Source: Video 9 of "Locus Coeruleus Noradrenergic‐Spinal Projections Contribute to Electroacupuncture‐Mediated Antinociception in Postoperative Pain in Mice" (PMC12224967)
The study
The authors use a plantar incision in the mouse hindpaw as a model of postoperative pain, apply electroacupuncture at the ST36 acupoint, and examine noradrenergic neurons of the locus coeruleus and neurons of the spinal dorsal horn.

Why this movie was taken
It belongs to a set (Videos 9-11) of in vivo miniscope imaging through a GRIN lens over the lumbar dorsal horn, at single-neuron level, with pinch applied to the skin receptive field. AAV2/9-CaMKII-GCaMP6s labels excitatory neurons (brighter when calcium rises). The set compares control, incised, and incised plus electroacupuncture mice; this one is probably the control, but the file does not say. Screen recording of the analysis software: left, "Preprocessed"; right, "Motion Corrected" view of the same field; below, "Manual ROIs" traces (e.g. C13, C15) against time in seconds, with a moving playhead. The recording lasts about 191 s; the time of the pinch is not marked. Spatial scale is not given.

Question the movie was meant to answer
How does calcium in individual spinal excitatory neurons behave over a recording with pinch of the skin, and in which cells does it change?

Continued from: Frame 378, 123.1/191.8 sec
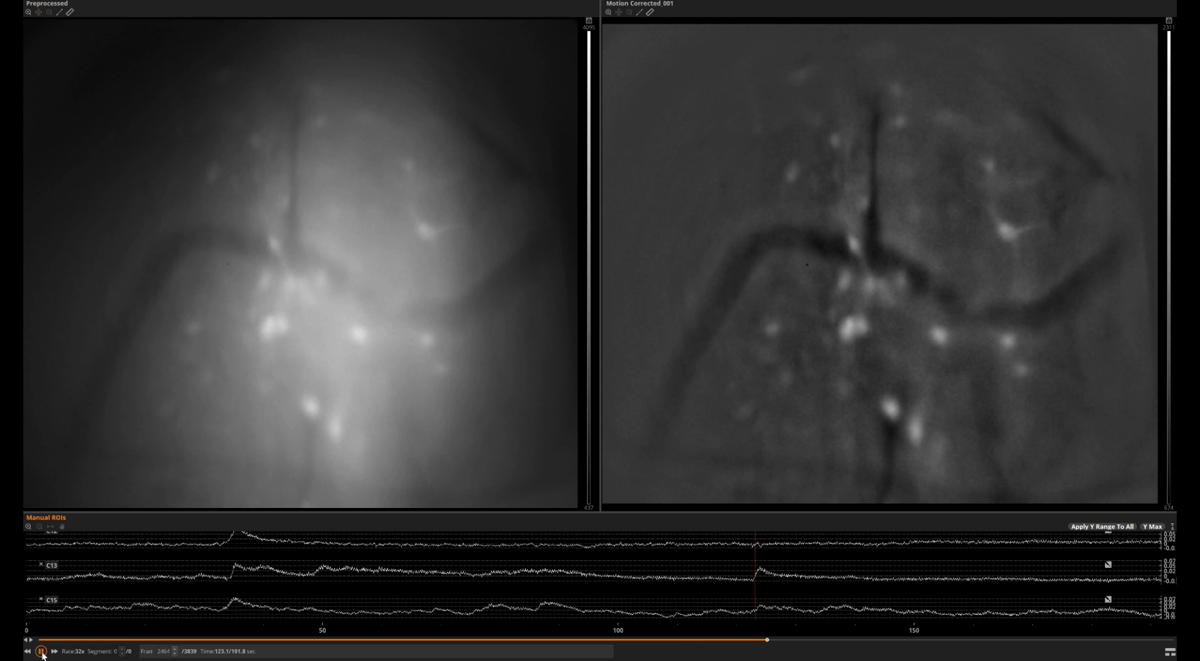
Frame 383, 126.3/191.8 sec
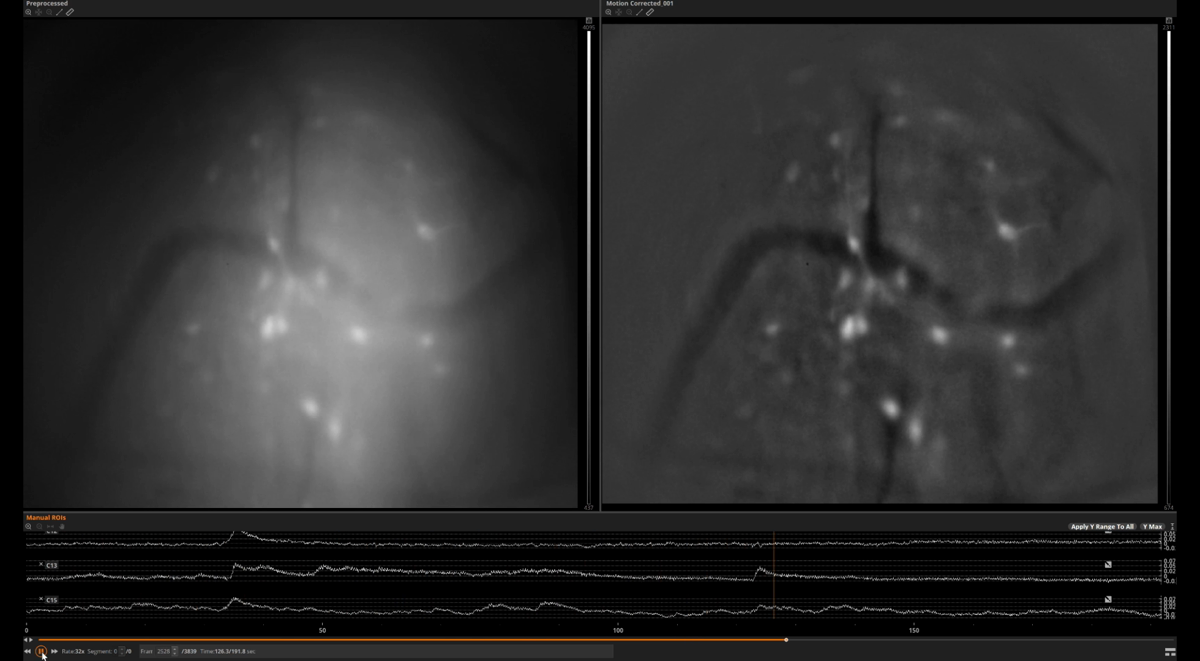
The fourth wave peaks and decays within this interval. Its field-wide glow is the strongest so far, about a quarter larger than in the first burst, and once past its peak it halves in about 1.6 s, much as the first did. The neuropil swells further in the first half, then falls below its starting level by 126.3 s. The close pair and the upper lateral soma with its process brighten at the same time. The lateral soma then dims, while the pair and a soma at the lateral end of the row below the crossing stay distinct, partly because the haze around them has cleared.

C13 peaks near 124 s and has already lost about half its rise, without the plateau or renewed bouts that followed the first burst. C15 also climbs, by about half as much as in the first burst, and stays raised; the trace above stays flat. Sensor decay and calcium clearance could explain C13's fall, so its firing has probably dropped sharply. A weaker overall volley is an unlikely reason for the missing afterdischarge, because the population glow is larger; less drive to C13 itself or stronger local inhibition would fit. Because the cells barely shift, movement is unlikely to explain the rise and fall.

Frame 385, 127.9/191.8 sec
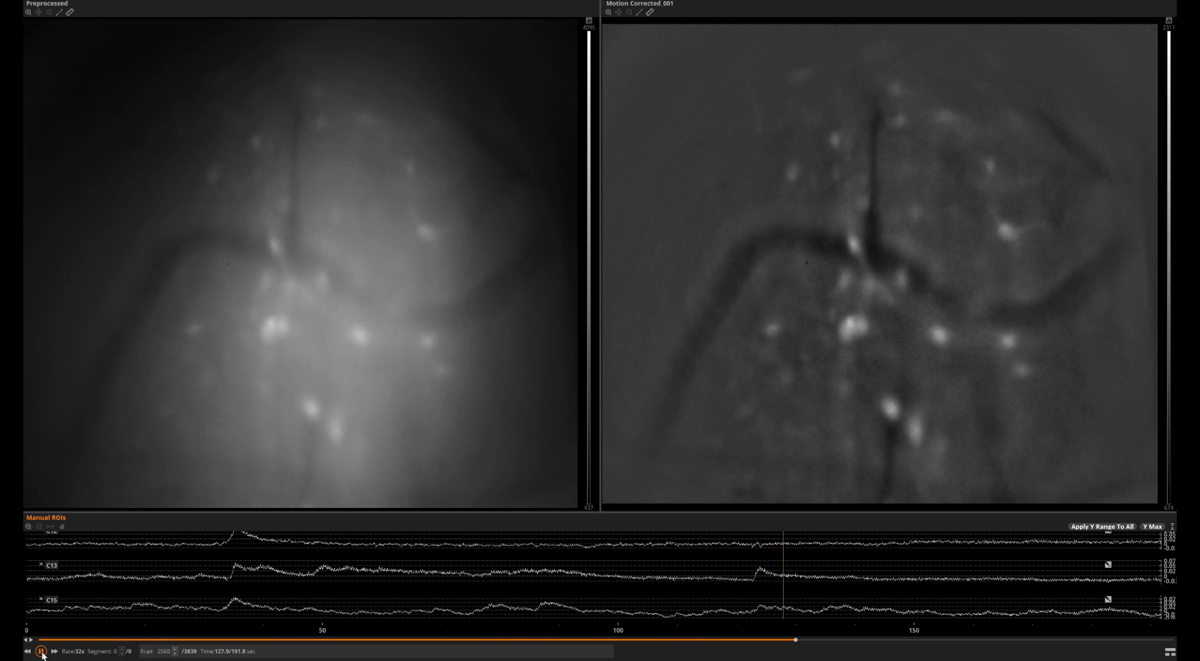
The dorsal horn neurons keep recovering from the fourth wave, with no sign of renewed firing. The upper lateral soma continues to dim and its process is fainter, while the neuropil haze sinks further. C13 has lost more than half of its rise by 127.9 s, about 4 s after its peak, and its fall is now slowing into a shallow tail. The fast part fits calcium being pumped out and GCaMP6s releasing it after a short spike train; the tail may be slow clearance or weak residual firing. Either way, this response so far lacks the plateau seen after 35 s.

The close pair stays bright but its two somata blend together, and the two lower somata also soften slightly. A small focus shift therefore probably explains part of the dimming, and the pair's persistent brightness need not mean continued firing. C15 stays slightly raised and the trace above it stays flat. The glow falls steadily, so no new shared input is driving these cells.

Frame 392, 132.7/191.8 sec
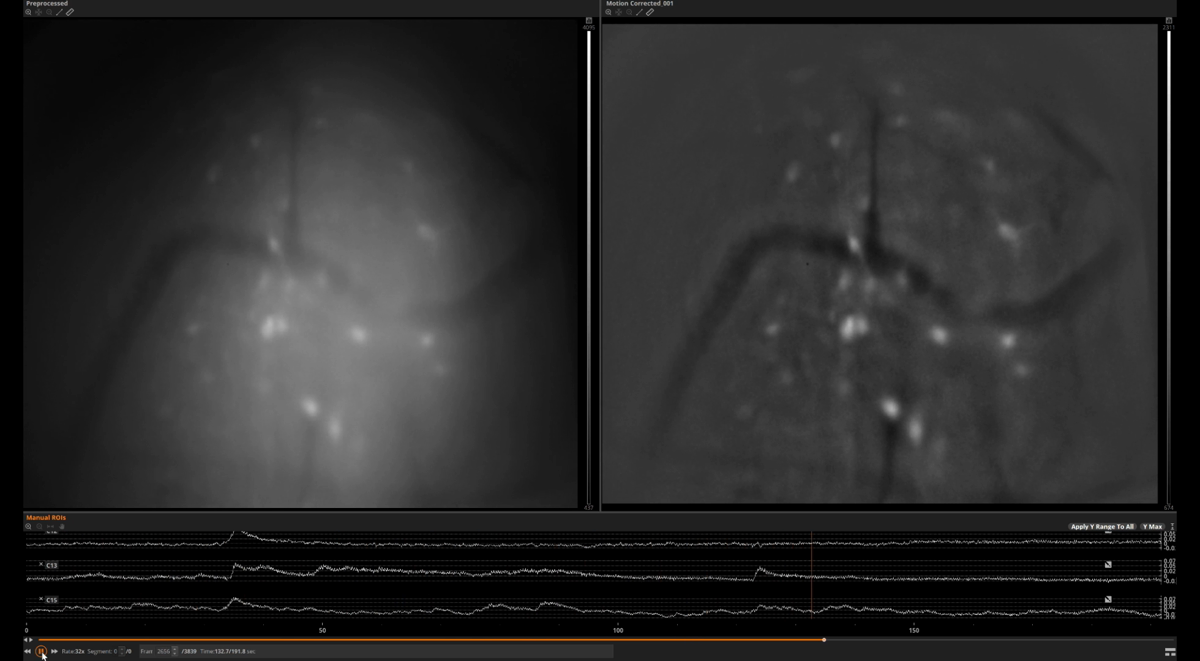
The dorsal horn network settles back toward rest after the fourth wave, and its last responders fade. The upper lateral soma dims further, and the soma at the lateral end of the row below the vessel crossing, which had stayed distinct at 126.3 s, now weakens too. The neuropil haze also sinks, which probably means less synchronous input to dendrites and axon terminals. C13 creeps down its shallow tail, still about a quarter of its peak rise above baseline, and the trace above it does not move. Roughly 8 s after its peak C13 shows no renewed bout; this slow tail could be calcium clearance or weak residual firing.

The close pair separates cleanly early in the interval and then partly blends again, so focus, not firing, explains its changes. The haze falls more than the two lower somata do, though a focus drift could still add to the dimming. C15 eases back toward its earlier level.

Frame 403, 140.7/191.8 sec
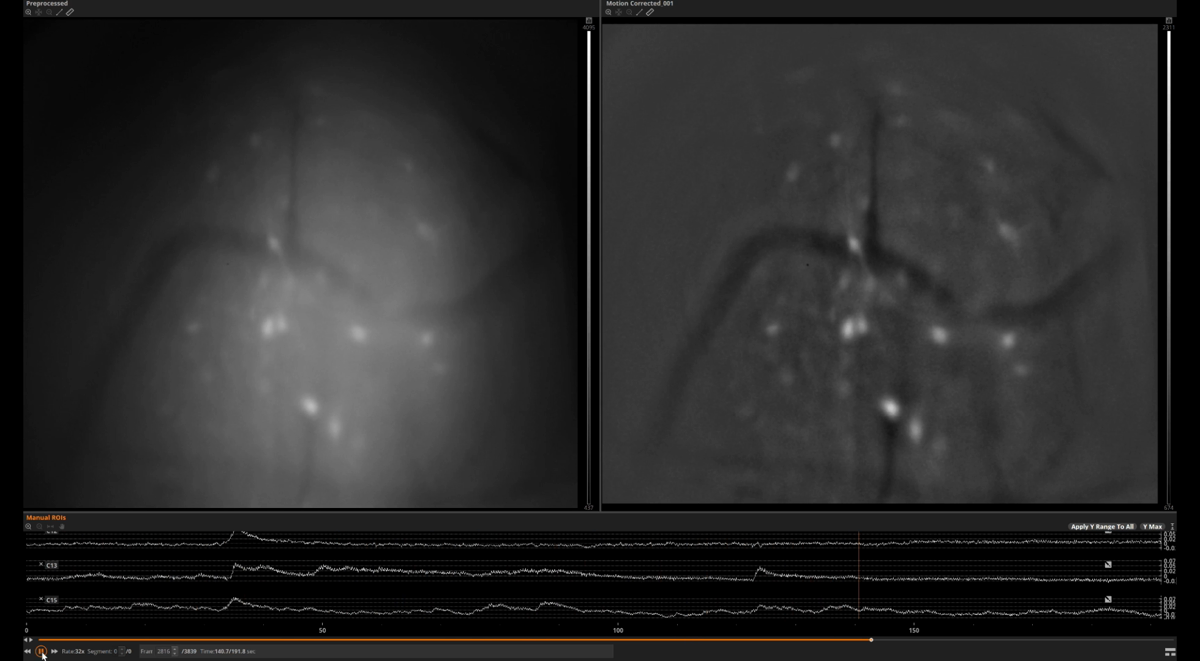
The dorsal horn network stays at rest after the fourth wave, with only weak, cell-specific activity. C15 makes one slow rise that peaks near 138 s, about as large as its response to the fourth wave, and is subsiding by 140.7 s; the soma matched to it brightens too. C13 drifts through the last of its tail with a tiny bump near 139 s, and the trace above stays flat. Similar rises came near 20, 79 and 87 s, so C15 probably fires in occasional spike trains of its own or follows a weak local input. Because such rises match its wave response in size, C15 is a poor guide to pinch by itself.

The upper lateral soma and its process fade a little more, as does the soma at the lateral end of the row below the vessel crossing. Both are now some 16 s past the C13 peak, too long for sensor decay after a single brief burst, so slow calcium clearance, dwindling firing or focus drift must contribute. The close pair blurs and then separates again, which points to focus. C13 shows no late renewed bout, unlike after the first burst.

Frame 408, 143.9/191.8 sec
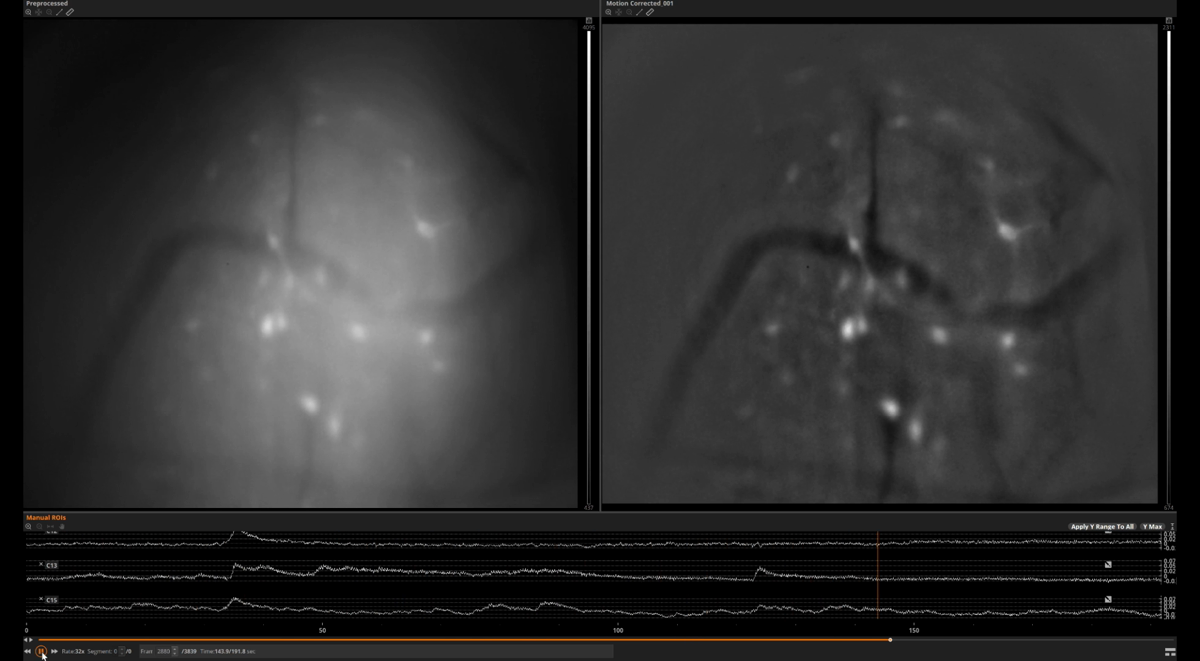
A fifth wave recruits some excitatory neurons, only about 19 s after the fourth, where earlier waves came about 30 s apart. The neuropil glow rises in the first half of the interval and further in the second, to a bit more than half the fourth wave's height and again mostly lateral to the straight vessel. The upper lateral soma brightens sharply in the second half, with one process reaching outward and another running up toward a small soma above it. Somata in the row below the vessel crossing also strengthen, most clearly the lateral one, and so do the far lateral pair. The cells end almost where they began and the two lower somata gain little, so calcium entry fits better than refocusing, although the close pair blurs briefly midway.

C13 and the trace above it stay flat and C15 only ripples, so this ensemble overlaps the fourth wave but leaves C13 out. A weaker pinch, a slightly different skin site or stronger inhibition could do this, as could spontaneous local drive; no stimulus is marked. The shorter gap could mean that a hand-timed pinch came early, or that this wave arose by itself.

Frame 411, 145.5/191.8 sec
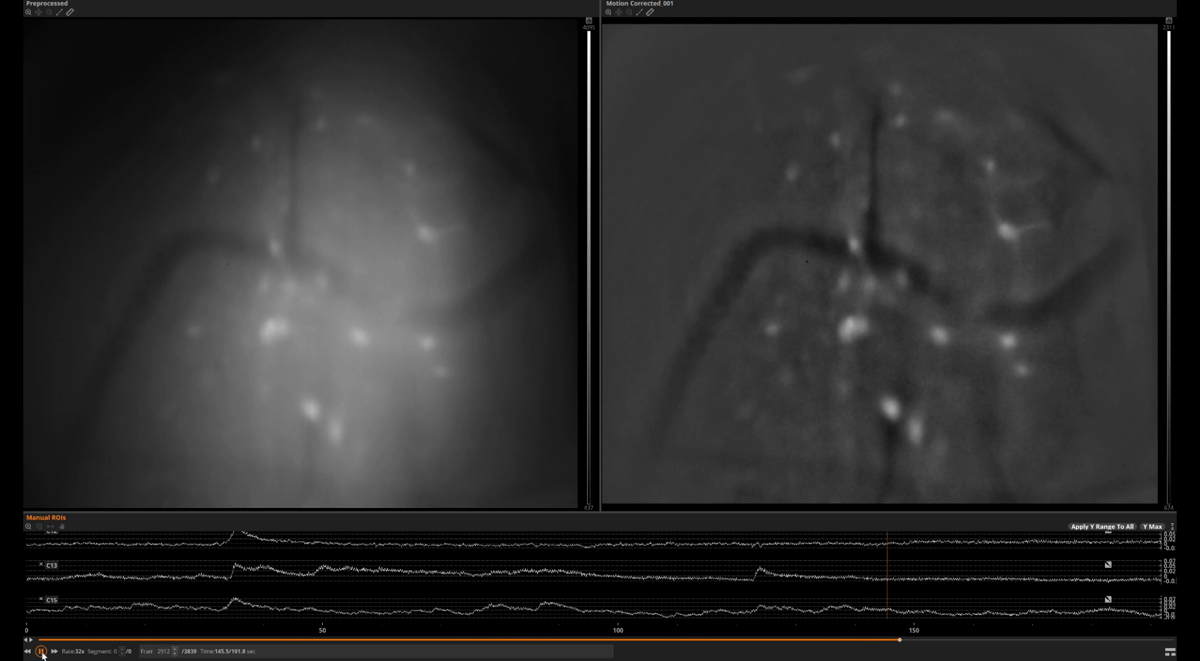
The fifth wave is already receding, at the same pace as the earlier ones. The neuropil glow loses about half its gain within 1.6 s, which suggests that the shared synaptic drive has largely stopped and that GCaMP6s is now mostly decaying. The upper lateral soma loses some of its brightness, though its outward process remains visible. The thin fibre running from the soma beside the vessel crossing into the row below also fades.

A small soma above the upper lateral cell stands out more clearly, as does the one near the far end of the straight vessel. The far-vessel soma also rose in the four earlier waves, slightly late in the second, so it is probably a late member of this ensemble, although falling haze could make it easier to see. The close pair blends and the two lower somata soften, so focus probably adds to the dimming elsewhere. C13 and the trace above it stay flat and C15 only ripples, so none of these three shows delayed recruitment.

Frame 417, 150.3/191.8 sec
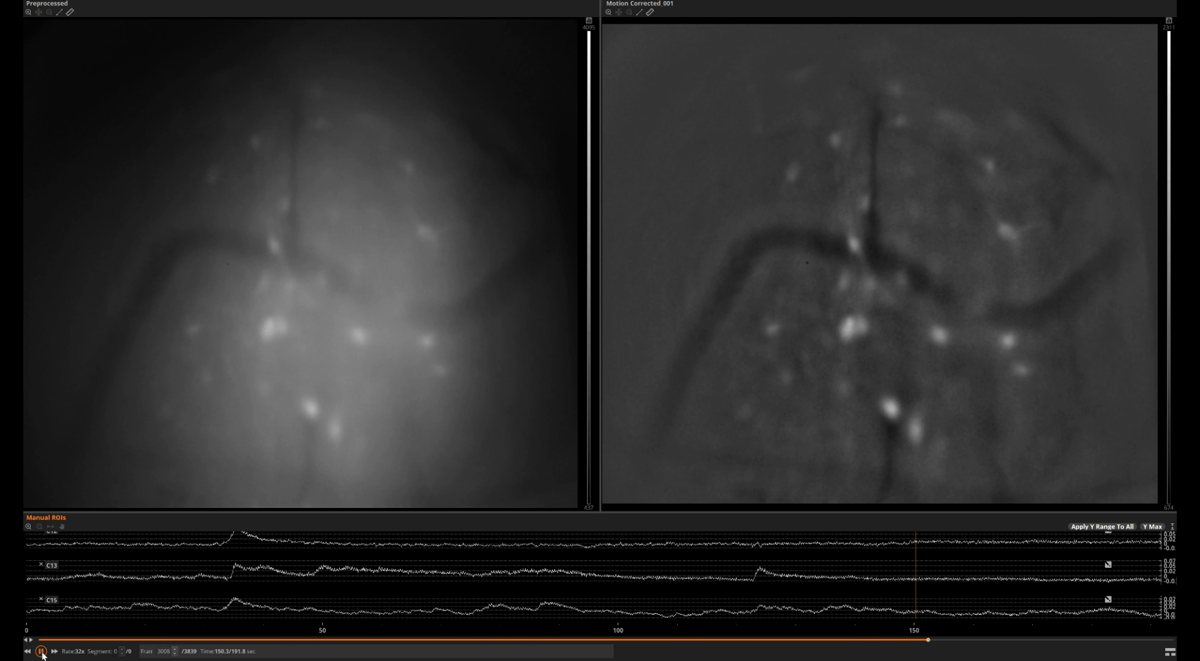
The fifth wave dies away and the dorsal horn network returns toward rest, though one small neuron may be starting its own activity. The neuropil haze keeps sinking, and the upper lateral soma dims mostly in the first two-thirds of the interval, leaving a faint process by 150.3 s. About 6 s after the wave, this decline fits calcium clearance and GCaMP6s decay without sustained firing. C13 stays flat and C15 only ripples; the trace above C13 creeps up slightly near 149 s, far less than in the first burst. None shows a late burst.

A small soma beside the straight vessel, just beyond the one at the crossing, becomes clearer toward the end. It made a similar rise on its own near 73 s, so spontaneous firing or weak local input is plausible, but thinner haze or a focus change could also reveal it. The thin fibre running from the crossing soma into the row below is distinct again, so its earlier fading was probably focus rather than lost activity.

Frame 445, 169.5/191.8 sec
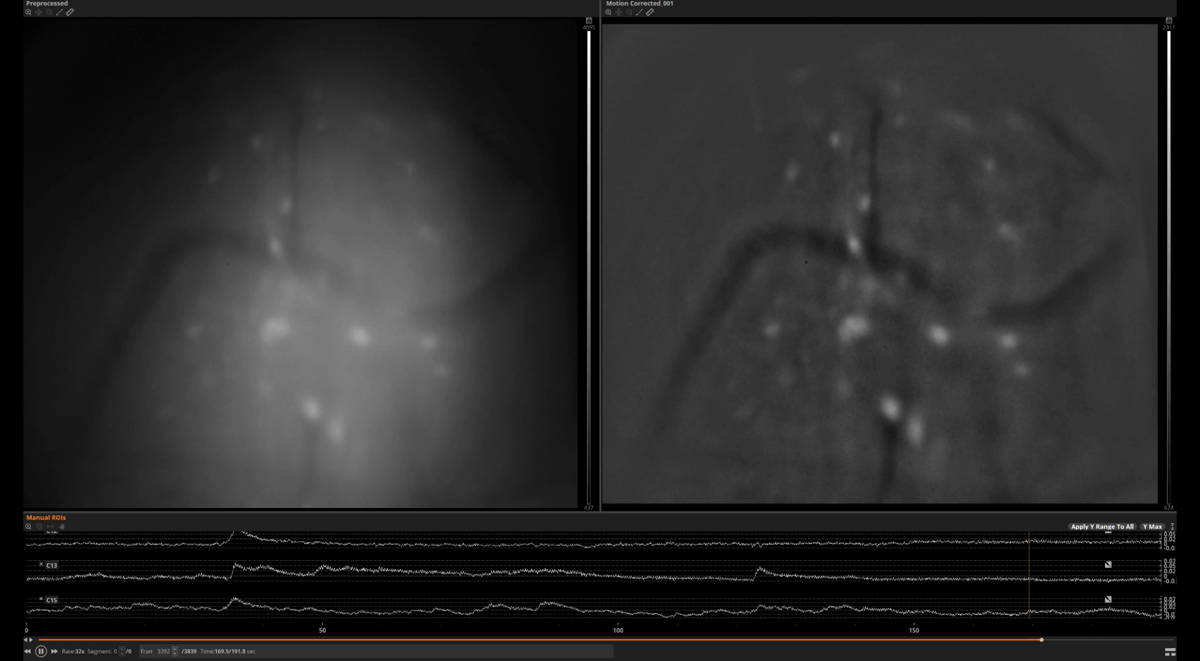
The neuron beside the vessel crossing, probably with neighbours, becomes active by itself while the rest of the dorsal horn network stays quiet. Its soma brightens abruptly near 163 s, and a branched process below it and a faint fibre along the straight vessel are clearest about then; the soma has largely faded by 169.5 s. It did the same near 51 s without a wave, and it joined the waves near 64, 94 and 124 s, so this looks like a neuron or small circuit that is intermittently active by itself as well as through shared input. Focus could still contribute to the limbs, because the close pair also changes sharpness.

The small soma just beyond it along the vessel strengthens to a peak near 157 s and remains distinct, which favours its own sustained or repeated firing over the earlier idea that thinning haze merely revealed it. The upper lateral soma fades further, without renewed recruitment. C13, C15 and the trace above them show no burst. With no field-wide rise in neuropil either, a strong pinch volley is unlikely, and the 30 s rhythm of the first four waves has not resumed in step.

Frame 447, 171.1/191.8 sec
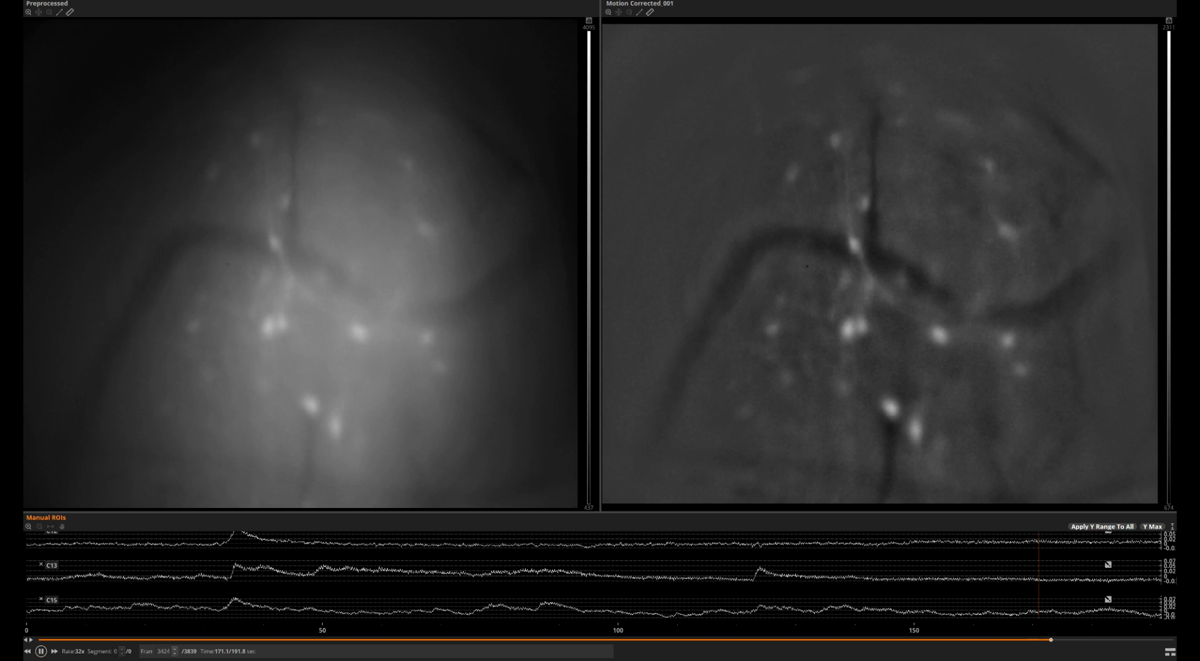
A sixth shared wave begins, about 29 s after the fifth. Within 1.6 s the neuropil glow rises across the field, again mostly lateral to the straight vessel, and the upper lateral soma starts to brighten. The rise so far is much gentler than at the start of the first five waves. C13, C15 and the trace above them stay near baseline, so this is another wave that misses the three plotted cells. The spacing fits a further pinch, but none is marked.

The branched process below the crossing soma returns at the same time, with limbs toward the close pair and the bright lateral soma, and the thin fibre beside the straight vessel reappears. The close pair separates into two somata and the two lower somata sharpen, while the crossing soma brightens little and the small one just beyond it dims slightly. Firing that filled these limbs with calcium should usually raise their parent soma too, so a shift through the focal plane probably explains the limbs, though local dendritic calcium entry remains possible. Part of their coming and going near 97 s may also be focus.

